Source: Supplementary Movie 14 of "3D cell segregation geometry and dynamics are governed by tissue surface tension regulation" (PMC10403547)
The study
The authors mix two vertebrate cell types in suspension, film them in 3D aggregates, and test how perturbing actomyosin contractility affects aggregation and the sorting of cell types.

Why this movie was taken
It is the perturbed case; the companion movie uses normal ectoderm. Zebrafish ectoderm progenitors expressing constitutively active Rho kinase (caROCK, which constantly activates non-muscle myosin 2) were mixed in equal amounts with mesoderm progenitors in a non-adherent agarose well. Frame labels: ectoderm-caROCK red, mesoderm green. The markers are described as fluorescent histones in nuclei (H2A-mCherry red, H2B-EGFP green), though the methods name an EGFP histone for caROCK ectoderm, so its exact red marker is unsure. Left: 3D reconstruction from structured-illumination optical sections, 10 µm apart in z. Right: simultaneous epifluorescence of the same aggregate, bottom view. One frame per 10 min; the printed clock, time after mixing, runs from 0.8 to 20.3 h. Scale bars 100 µm.

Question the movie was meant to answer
How do the two cell types become arranged relative to each other in the aggregate over time, when the ectoderm cells express caROCK?

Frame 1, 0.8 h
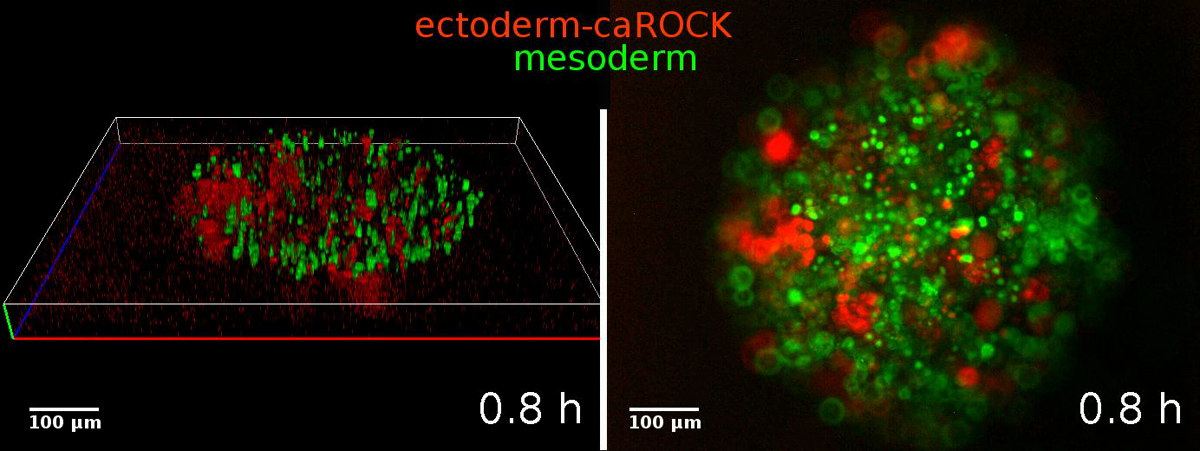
These zebrafish progenitors have only just come together, so the aggregate is still a loose, broad mixture about 500-600 µm across with no inner or outer tissue. In earlier work, cells with different cadherin adhesion and actomyosin cortical tension sorted by exchanging neighbours until like cells shared contacts. Cadherins hold contacts together, while myosin 2 in the cortex sets cell surface tension and how far contacts spread. In such assays, normal ectoderm, the more contractile type, typically ends up inside, enveloped by mesoderm. Constitutively active ROCK should push myosin 2 activity higher in the ectoderm alone. The test is whether this strengthens internalization, or instead makes ectoderm cells too stiff and round to spread contacts and rearrange.

At 0.8 h, mesoderm nuclei are scattered through the centre and out to the rim, and ectoderm-caROCK cells lie among them. The ectoderm is already patchy: several clumps sit within the mixture and others at the edge, including one of closely packed, rounded bodies about 20 µm wide. That is nearer cell size than nuclear size, so the marker may fill these cells. The clumps could reflect early ectoderm-ectoderm adhesion or incomplete dissociation; one frame cannot separate these.

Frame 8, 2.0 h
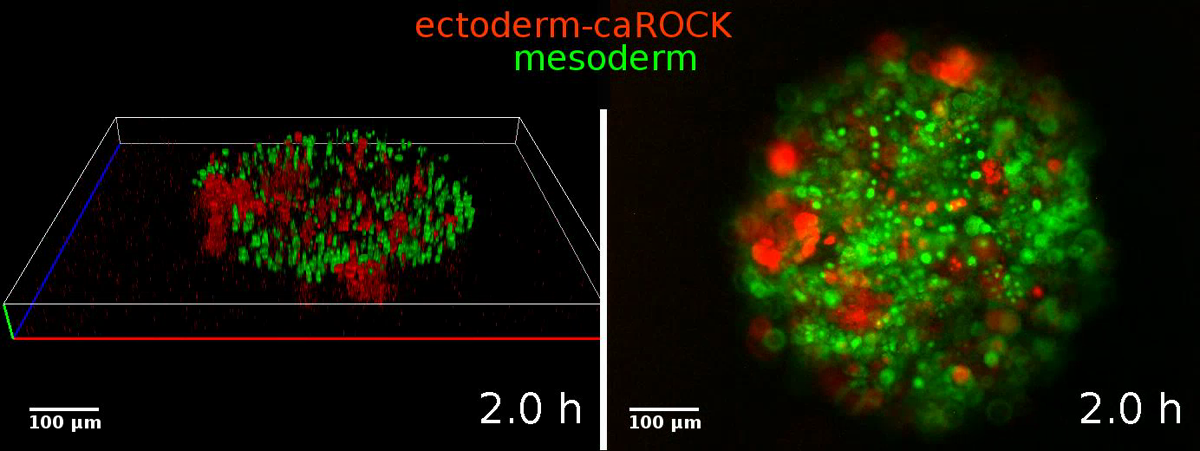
The mixed aggregate is compacting while its two cell types stay intermingled. It narrows by roughly a tenth, and its ragged fringe of loosely attached cells draws into a smoother, rounder rim. New cadherin contacts and cortical tension probably pull the cells together, as in other aggregating progenitors, though settling in the well could contribute.

Ectoderm-caROCK cells are rearranging locally. The elongated group at the rim rounds up by about 1.5-1.7 h, with cells curved around a dimmer centre. By 2.0 h its bright cells form smoother masses with fewer distinct outlines, suggesting that they have spread their contacts with each other. High myosin activity has therefore not visibly stopped these cells from cohering. The separate bodies in the clump deeper in the mixture also blur, but that could be a change of focus.

Large ectoderm clumps remain at the edge and mesoderm still fills the middle, so neither tissue has yet enveloped the other. Cohesion is building ahead of any inside-outside order.

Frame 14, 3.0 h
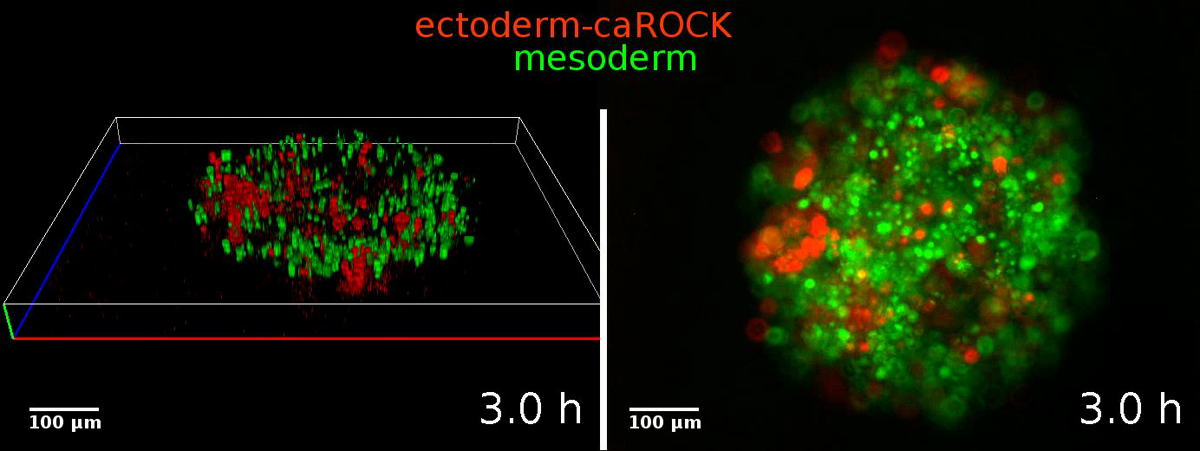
The aggregate keeps compacting while its ectoderm rearranges locally: its diameter falls from about 550 to 520 µm over the hour, roughly the pace of the previous interval, so new contacts are still drawing the cells together. Ectoderm-caROCK cells at the rim are being drawn into larger groups. One bright body, probably a cell or tight cluster, moves a few tens of micrometres inward and toward the large rim clump, becoming oval on the way, though sharper focus may exaggerate its change in shape. Within that clump, two bright masses separated by a dimmer centre become a nearly continuous band. Ectoderm-ectoderm adhesion, with cortical tension pulling cells together, probably drives this.

Rounded cell outlines are distinct again in the clump by 2.8-3.0 h, so the smoothing I read as contact spreading at 2.0 h was probably partly focus.

In the reconstruction, this clump sits less exposed, with mesoderm nuclei now on its outer side, hinting at local engulfment. Another ectoderm clump still protrudes and small ectoderm groups remain scattered, so high myosin activity permits local coalescence, but sorting is far from complete.

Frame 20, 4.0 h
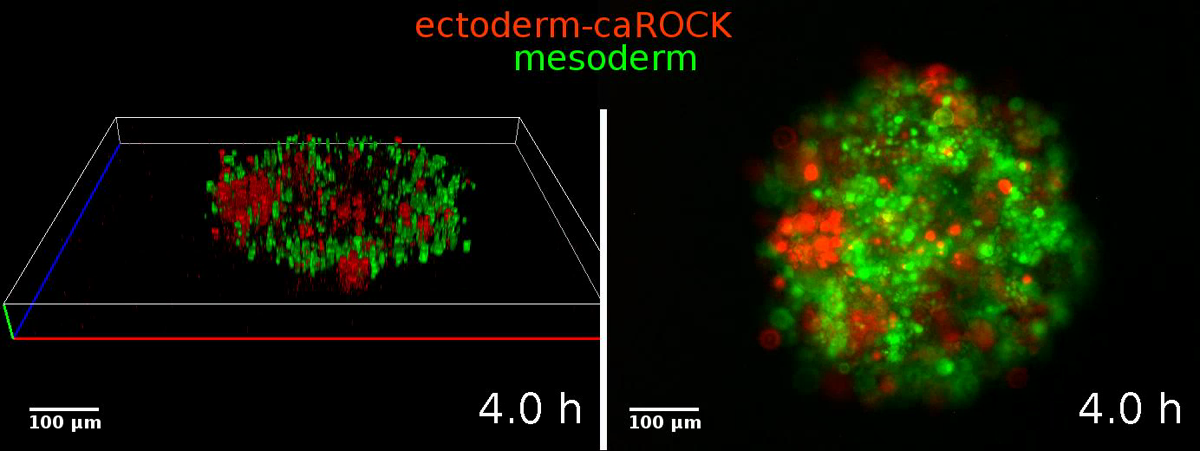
The ectoderm-caROCK cells are consolidating locally, while the two tissues remain mixed overall. Over the hour, the large rim clump closes up: its curved band of cells around a dim centre fills from about 3.5 h, and by 4.0 h it is a compact block about 100 µm wide. Its outer side moves inward by a few tens of micrometres, more than its inner side, so the clump is condensing as well as being carried in as the aggregate narrows slightly. Ectoderm cohesion and high cortical tension probably drive this, although cells entering the focal plane could help fill the gap.

Individual rounded cells remain distinguishable within the block, so cohesion has not erased their outlines; strong cortical tension may limit contact spreading.

The engulfment I suggested at 3.0 h is not progressing clearly: mesoderm is sparse on the clump's outer face. The second clump looks more compact but still protrudes, and small ectoderm groups stay isolated within the mesoderm.

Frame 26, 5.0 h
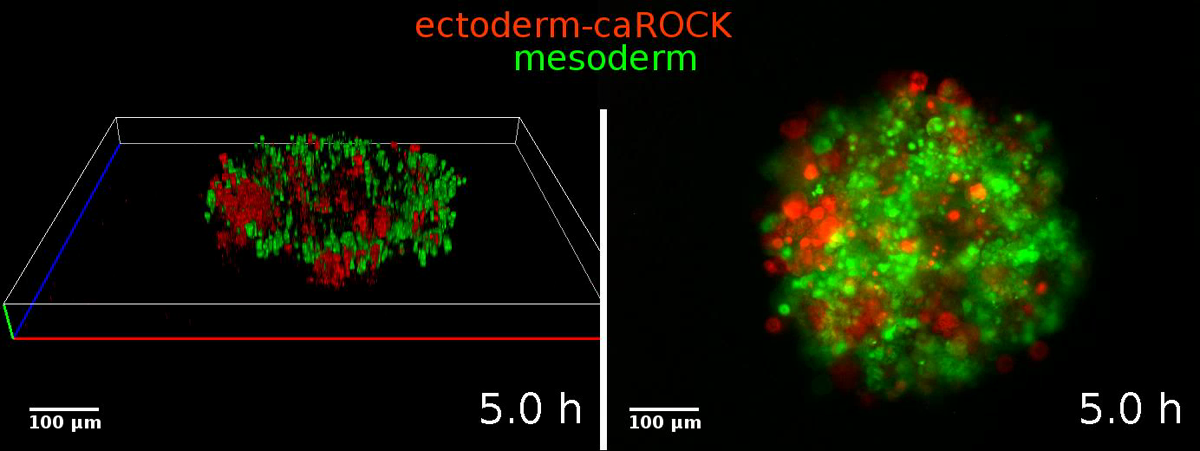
Ectoderm-caROCK cells hold onto each other but are not moving inward, so sorting has slowed to local rearrangement. Compaction has not: the aggregate loses about another 5% of its diameter, the same pace as before, so the cells still gain contacts overall without the two tissues changing order. The large rim clump stays at the surface and does not condense further: its block becomes a looser band along the rim, with separate rounded cells on its outer face and mesoderm against its inner side. The block I described at 4.0 h may therefore have owed something to focus.

The second clump changes more. In the reconstruction, its protruding knob at 4.0-4.2 h becomes a broader, flatter patch by 4.7-5.0 h, probably as its cells join neighbouring ectoderm along the aggregate's flank.

Several isolated ectoderm bodies within the mesoderm barely shift over the hour, and single round ectoderm cells stand out around the rim, partly through sharper focus. High cortical tension may limit their contact spreading with mesoderm and slow neighbour exchange. No ectoderm core or mesoderm envelope is visible.

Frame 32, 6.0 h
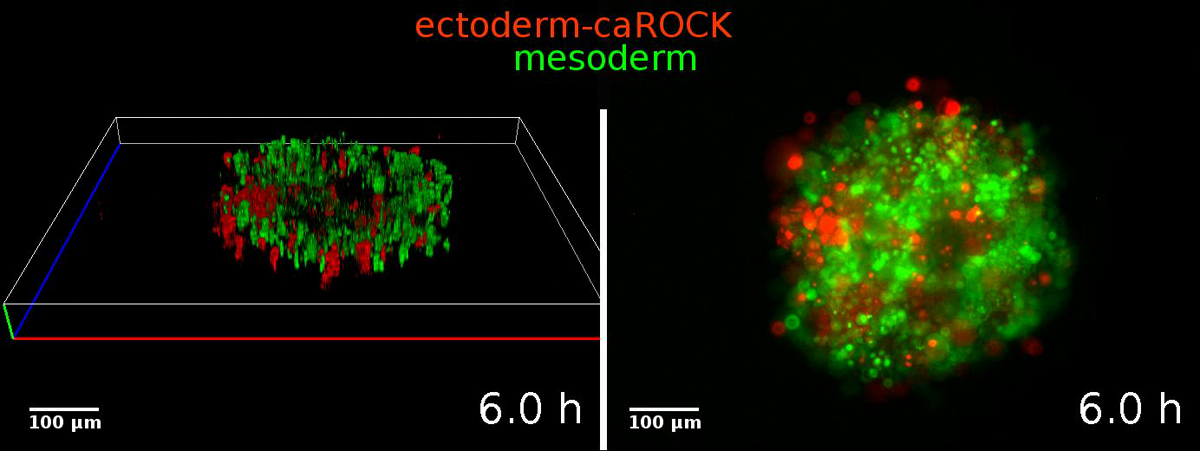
The mesoderm is consolidating while the ectoderm-caROCK cells stay at its margin, a first hint that they are being left outside rather than internalized. The aggregate narrows by only about 5-7%, but mesoderm nuclei pack into a more continuous mass. More separate, round ectoderm cells stand just beyond it: one projects clearly from 5.3 h, and others are distinct by 5.8-6.0 h. Mesoderm cells probably gain contacts with each other while highly tensed ectoderm cells fail to spread against them, although cells coming into focus could inflate the count.

The large rim clump looks fused around 5.7 h, but by 6.0 h it is smaller and broken into rounded cells, so its cohesion looks weak or unstable. In the reconstruction, both clumps give way to smaller ectoderm groups along the outer flank. The second clump's flattening at 5.0 h did not last: it narrows and projects again. A few ectoderm bodies persist inside, so sorting remains incomplete.

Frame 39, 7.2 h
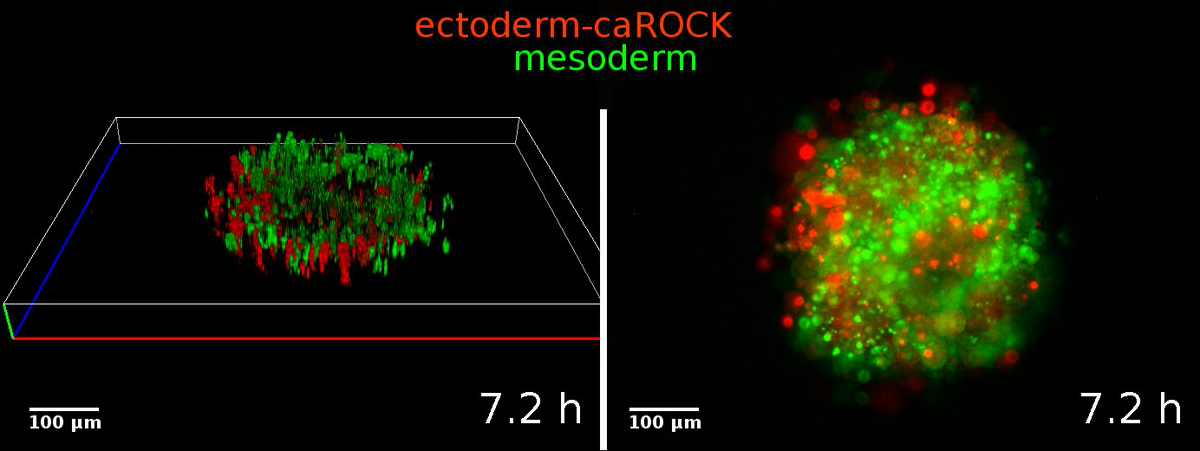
The mesoderm keeps consolidating and the ectoderm-caROCK cells increasingly border it, strengthening the hint from 6.0 h that contractile ectoderm is being left outside. Overall compaction is now slowing: the diameter falls only 2-3%, and most of the narrowing is along one axis, so cells are changing places more than packing closer. In the reconstruction, mesoderm nuclei fill more of the formerly sparse middle, while the ectoderm changes from a few projecting clumps to a more continuous row along the near flank, clearest from about 6.8 h. Mesoderm contacts probably pull that tissue together, while high cortical tension keeps ectoderm cells round and poorly spread against it.

Separate round ectoderm cells persist just beyond the mesoderm, especially around the large rim clump. That clump stays at the surface; its cells look fused again at 7.2 h, so the break-up at 6.0 h was not lasting, or was partly focus.

Sorting remains incomplete: several ectoderm bodies hold their places around a dim interior gap, which mesoderm begins to narrow only late in the interval, and some mesoderm nuclei also lie outside the main mass.

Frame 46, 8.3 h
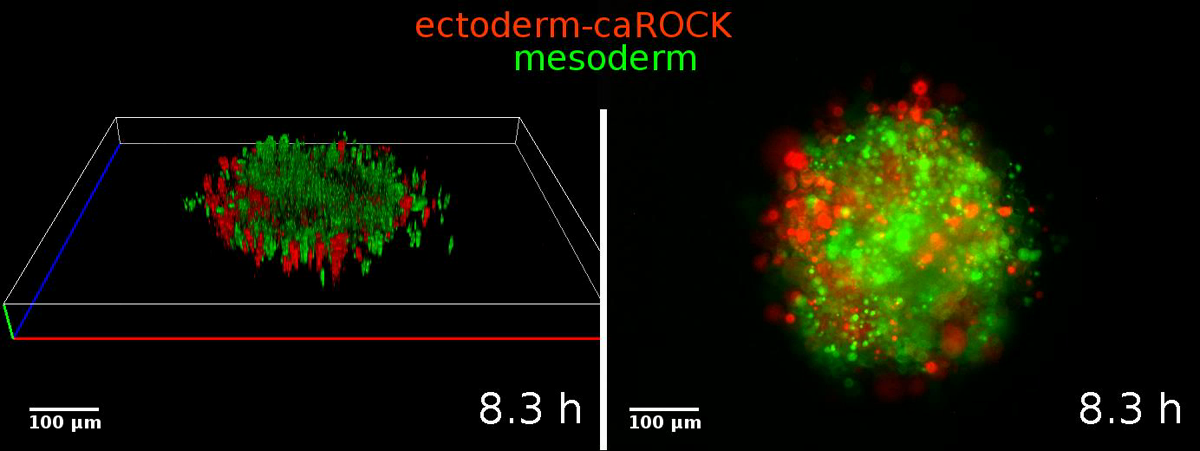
The mesoderm is closing into a continuous inner mass with ectoderm-caROCK cells along its edge, the clearest sign yet that the usual inside-outside order is reversing. In the reconstruction, mesoderm nuclei progressively fill the dim interior gap, most clearly by 8.0-8.3 h, while the aggregate narrows only slightly. Mesoderm cells are therefore probably rearranging and gaining contacts with each other, although brighter rendering of deep nuclei could exaggerate the filling.

Ectoderm cells border this mass along the near and adjoining flanks, with a few on the far side, so the border is still patchy. The large rim clump alternates between fused-looking and separate rounded cells without moving inward, consistent with high cortical tension limiting its contact spreading.

Sorting is incomplete: several ectoderm bodies remain inside. Some mesoderm nuclei also sit beyond the rim, and clusters of tiny histone-bright specks near the edge may be fragmented nuclei of dying mesoderm cells.

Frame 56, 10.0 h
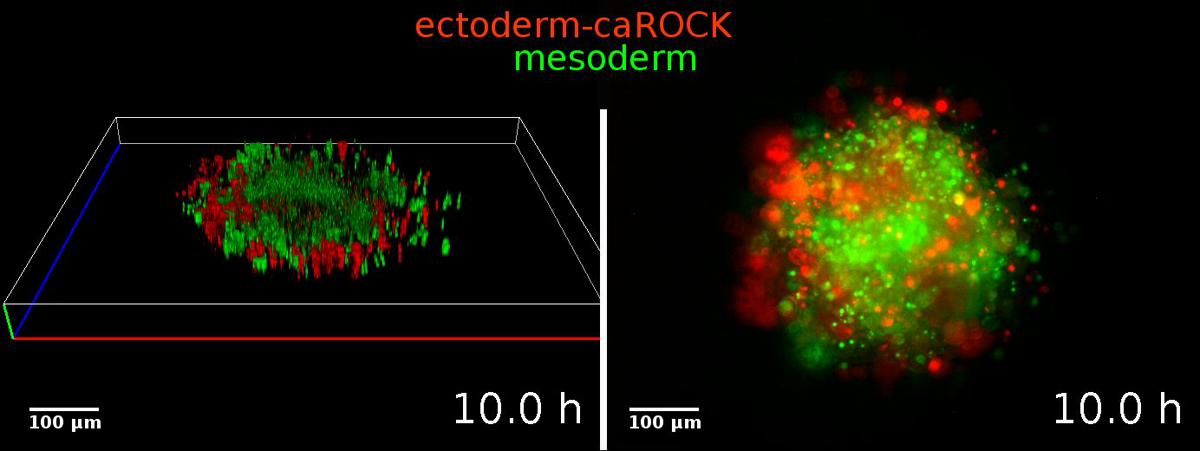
The ectoderm-caROCK cells are gathering along one flank outside the mesoderm, so the reversed order advances on that side but is still not an envelope. Compaction has stopped: the aggregate is smallest, about 410 µm across, near 8.8 h, then widens by about 7% along one axis while shortening along the other, so its area barely grows. The widening comes mostly from blurred ectoderm masses that appear beyond the flank next to the large rim clump from about 9.2 h and are prominent by 10.0 h. These cells may be squeezed out of the mesoderm or be shifting around the aggregate from another depth; their blur places them out of focus, so their origin is unclear.

The large rim clump draws into a narrow band by 9.5 h, then broadens into a fused-looking mass. Ectoderm cells evidently still cohere, despite probably spreading poorly against mesoderm.

The mesoderm keeps its dense centre, covering roughly two-thirds to four-fifths of the middle of the reconstruction; sparse zones within it open and close from frame to frame. Several ectoderm bodies remain nearly fixed within the mesoderm, diffuse ectoderm signal reaches inward from the clump, and mesoderm nuclei still occupy much of the opposite rim.

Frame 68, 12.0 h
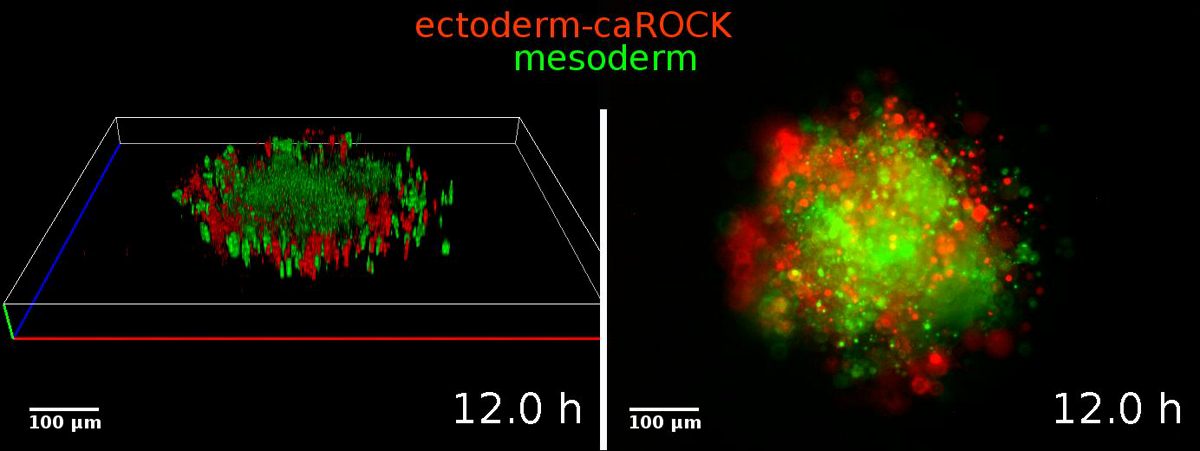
The mesoderm is pulling together into a central mass and the ectoderm-caROCK cells are collecting outside it, so the reversed order now shows on several sides. The order changes mainly because mesoderm leaves the rim: its signal in the outer quarter of the aggregate keeps falling relative to its average, while the ectoderm's hardly changes. In the reconstruction, mesoderm nuclei fill the remaining sparse zones from about 11.0 h and still do at 12.0 h. Over the same period, the diffuse ectoderm signal reaching inward from the large rim clump recedes, and mesoderm occupies much of that region by 12.0 h. Mesoderm-mesoderm contacts are probably replacing mixed ones, leaving poorly spreading ectoderm outside, though cells shifting in depth could contribute.

The blurred ectoderm bodies on the flank merge into a smoother mass by 11.0 h that persists, so these cells stay together there rather than passing through. More round ectoderm cells also border the adjoining and opposite rims. The aggregate does not shrink, so this is rearrangement without compaction.

The envelope remains incomplete: ectoderm bodies persist within the mesoderm, and mesoderm still reaches the rim opposite the flank mass.

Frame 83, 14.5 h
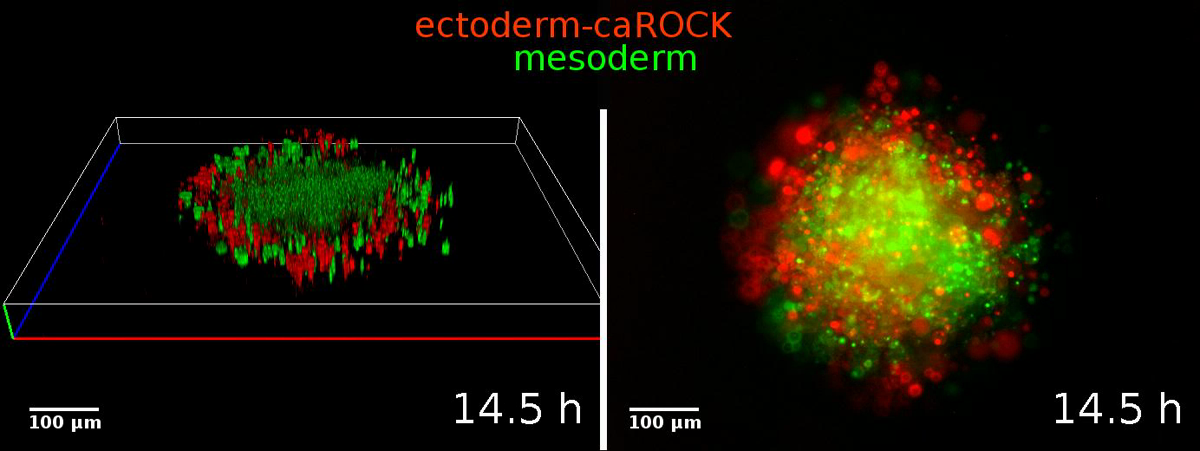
The two tissues separate side by side in the middle of the aggregate, while the ectoderm-caROCK cells spread into a looser, more even border around it. From about 12.5 h ectoderm signal builds over one part of the middle, rising by about three-quarters by 14.5 h as the mesoderm signal there falls by about a third. The neighbouring part does the reverse, losing over 40% of its ectoderm signal while its mesoderm signal rises by more than half. Like cells are probably gaining contacts with their own kind, so retained ectoderm gathers beside the mesoderm instead of leaving, although epifluorescence cannot show whether one lies over the other. A separate mesoderm patch also blends into the main mass by about 13.2 h. In the reconstruction, mesoderm fills the centre throughout and ectoderm forms a nearly continuous band along the near flank.

Ectoderm cohesion looks weaker at the rim. Two round bodies stand apart at the large rim clump by 12.7 h, the rest of the clump forms a band that breaks into small round cells by about 14.0 h, and the flank mass dims and becomes grainier. High cortical tension probably keeps these contacts small, though focus contributes.

The aggregate's width barely changes. Reversal remains partial: mesoderm nuclei still alternate with ectoderm in the outer ring, and a mesoderm cluster becomes clearer at the rim beside the flank mass.

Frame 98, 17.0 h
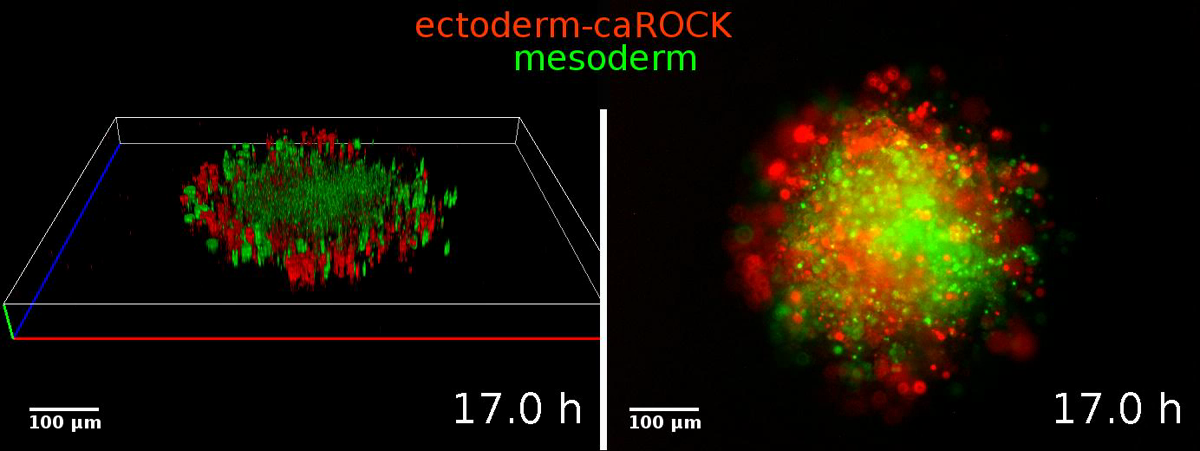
The arrangement is now nearly static: the mesoderm keeps its core and the ectoderm-caROCK cells keep their patchy border, with no change in overall width. In the reconstruction the core stays filled, ectoderm still dominates the near flank and mesoderm nuclei still interrupt the outer ring. The two round ectoderm bodies at the large clump's old site on the rim barely move, consistent with tense cells that make few new contacts.

The side-by-side separation inside runs on but levels off by about 16 h. The ectoderm patch over part of the core strengthens by only a further fifth, and mesoderm signal there drops by about a quarter, while the brightest mesoderm narrows to the other side and becomes continuous with mesoderm at the rim away from the ectoderm flank mass. Ectoderm may be spreading over or under the mesoderm there, or gathering within it; epifluorescence cannot tell. The levelling off suggests that neighbour exchange is close to stopping. A large round ectoderm body at the rim fades after 15.8 h, perhaps by leaving focus.

The border I called more even at 14.5 h now looks lopsided, with mesoderm exposed on one side, so the reversal remains partial.

